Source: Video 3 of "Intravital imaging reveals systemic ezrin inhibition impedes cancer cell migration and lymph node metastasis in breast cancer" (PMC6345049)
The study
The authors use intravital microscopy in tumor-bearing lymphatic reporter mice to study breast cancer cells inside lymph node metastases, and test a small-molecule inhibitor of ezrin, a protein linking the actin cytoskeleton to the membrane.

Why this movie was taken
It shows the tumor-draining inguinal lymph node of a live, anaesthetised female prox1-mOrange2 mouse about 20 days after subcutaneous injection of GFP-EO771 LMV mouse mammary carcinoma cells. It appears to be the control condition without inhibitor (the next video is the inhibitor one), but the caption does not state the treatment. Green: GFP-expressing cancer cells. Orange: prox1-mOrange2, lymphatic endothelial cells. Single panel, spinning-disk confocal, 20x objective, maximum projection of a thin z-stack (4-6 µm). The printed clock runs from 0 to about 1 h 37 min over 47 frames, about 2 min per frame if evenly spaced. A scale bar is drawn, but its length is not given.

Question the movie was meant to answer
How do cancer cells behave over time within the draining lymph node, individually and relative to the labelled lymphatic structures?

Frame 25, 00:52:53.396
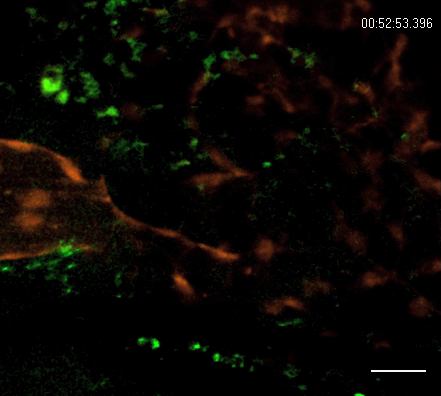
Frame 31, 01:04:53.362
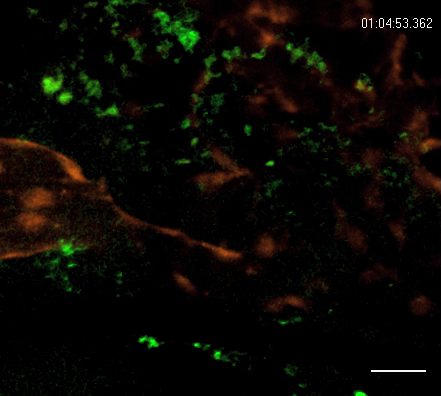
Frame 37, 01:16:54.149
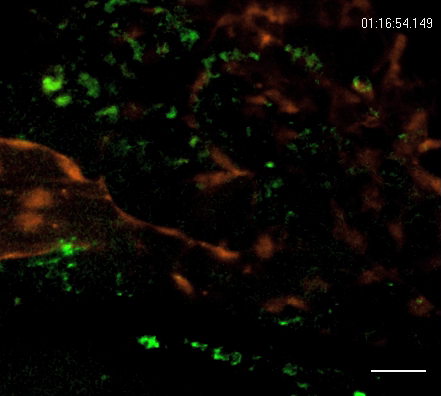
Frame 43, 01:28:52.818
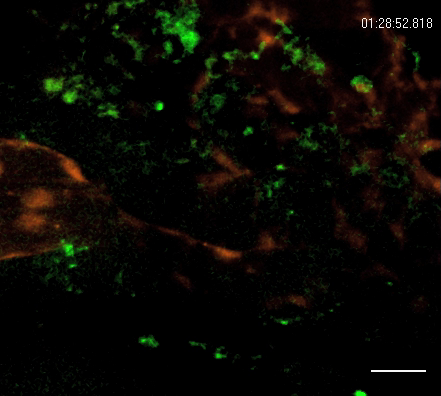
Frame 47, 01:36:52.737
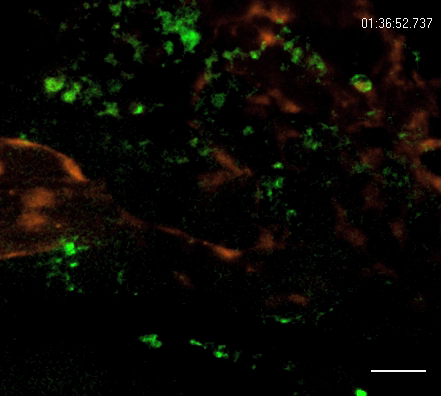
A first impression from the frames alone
A GFP-positive ring forms around the end of one Prox1-mOrange2 body and persists. Frames: the mOrange body is present without a clear GFP edge early on. A faint GFP edge appears at about 51-59 min, becomes a near-complete rim with mixed signal inside by 1 h 17 min, and stays in place to the end. Nearby mOrange bodies have scattered GFP but no such rim. Inference: a GFP-positive cell could be wrapping an endothelial end, a sinus macrophage carrying tumour GFP could be attached there, or an endothelial or phagocytic cell could hold GFP at its periphery. Slow depth drift could also reveal a rim that was always there, since other GFP patches emerge in the same period.

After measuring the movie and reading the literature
Focus drift probably reveals a round green cell
A green ring that seems to form around the end of a lymphatic cell is most likely a round green cell partly overlapping it, brought into view as the imaged depth slowly shifted.

What would settle this, a z-stack through the body, is not available, so depth order and enclosure are untested. The claim was that a green ring forms around one end of a lymphatic endothelial body in a tumour-draining lymph node.

The ring, one example, is real in the pixels. Corrected green signal is near zero through frame 21, 15 grey levels at frame 29, 28 at frame 33 and 57 at frame 46, without saturation. It has structure that the red body lacks.

Two parts of the description fail. The mOrange body was barely visible in frames 1-9 and brightened until about frame 33, so this place was still entering the imaged slab. And the ring does not enclose it: only 23% of the green disc lies within the earlier body outline and 48% within the later one, with the dark hole in the part that sticks out. At about 9 x 10.5 um (scale inferred from Fig. 3A) it looks like a round cell overlapping the endothelial end.

Depth clearly changes during the movie: of 45 mOrange bodies, 19 more than doubled and 16 more than halved from early to late frames. Late arrival is ordinary too: 22 of 55 other late green objects were nearly absent in frames 15-24. The ring dims at frames 35-38 and returns; 16 of 56 other green objects do the same, against 0-2 in shifted windows. Distant mOrange, measured without the ring, also shows the plane returning at frames 40-43.

Some results go against this reading. Most green objects (35 of 56) neither dip nor bump. The mOrange body beside the ring does not dip, and only 1 of 38 mOrange objects does. mOrange plane matching predicted ring brightness no better than time alone. The drift is therefore uneven, and some real movement of the cell remains possible.

In the inhibitor movie, one similar ring about 7 um wide has no mOrange inside and later vanishes. A green ring thus needs no endothelial end within it.

The source paper does not describe or plot the ring in the text or figures I read. The nearest opened paper shows tumour cells in Lyve-1-lined sinuses touched by macrophages.

I judge it about 80% likely that depth change revealed a round green cell overlapping this one endothelial end. Whether it is a tumour cell or a phagocyte, and whether it truly touches the endothelium, is not shown. Nothing new is established.

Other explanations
GFP cell truly moving in depth onto the endothelium, alone or with drift: about 8%. For: rim texture changes between frames; host mOrange does not dip. Against: 16 other objects share the dip. Tracking in depth is impossible here.
Tumour cell actively wrapping the endothelial end: about 6%. For: rim over the mOrange tip with mixed colour. Against: about half to three quarters of the disc lies outside the body. Untestable without z.
Endothelial cell holding GFP at its own edge: about 3%. Against: the disc projects beyond the mOrange outline.
Macrophage carrying tumour GFP: an open identity question, compatible with the main explanation; perhaps 25% (guess, no macrophage label).
mOrange leaking into green: rejected; the rim has structure and brightness absent from the red body.
Bleaching or global gain: rejected as cause; other green cells fade while this brightens.
Remaining 3%: other.

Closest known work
Nearest: PMC6930078 (opened at matching passages): GFP melanoma and 4T1 cells in the subcapsular sinus lined by Lyve-1+ endothelium, in close contact with Siglec1+ macrophages whose protrusions spread over the cancer cell. Same: GFP tumour cells beside sinus endothelium in draining nodes. Differs: fixed 3D tissue with macrophage label, and the macrophage spreads over the tumour cell. 
PMC4358226 (opened at matching passages): live imaging of tumour tdTomato closely associated with LYVE-1+ structures and taken up by CX3CR1+ sinus macrophages; particles rather than a cell-sized ring.
PMC13193709 (only the abstract opening seen): skin CD169+ macrophages ingest live melanoma cells.
PMC3543396 (only the abstract opening seen): movement artefacts in intravital imaging.
PMC6345049 (source, opened): not reported.
Left as new: nothing that I can support; a GFP ring enclosing an endothelial end would differ, but enclosure is not shown.

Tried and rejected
Repeated frames, saturation and bleed-through checked and rejected. In-plane shift in the right half is under about 1.5 px after frame 13. Tile correlation: 19% of 388 tiles follow the rim at r>0.5 (shifted nulls 1-13%), 10% oppose it, so most do neither. mOrange plane matching did not beat time alone. Host mOrange showed no dip. No cell tracking was run on the rim; that no cell slides in from the side is by eye. A faint green patch in frames 2-4 about 17 px away (by eye) may or may not be the same cell and was not used.

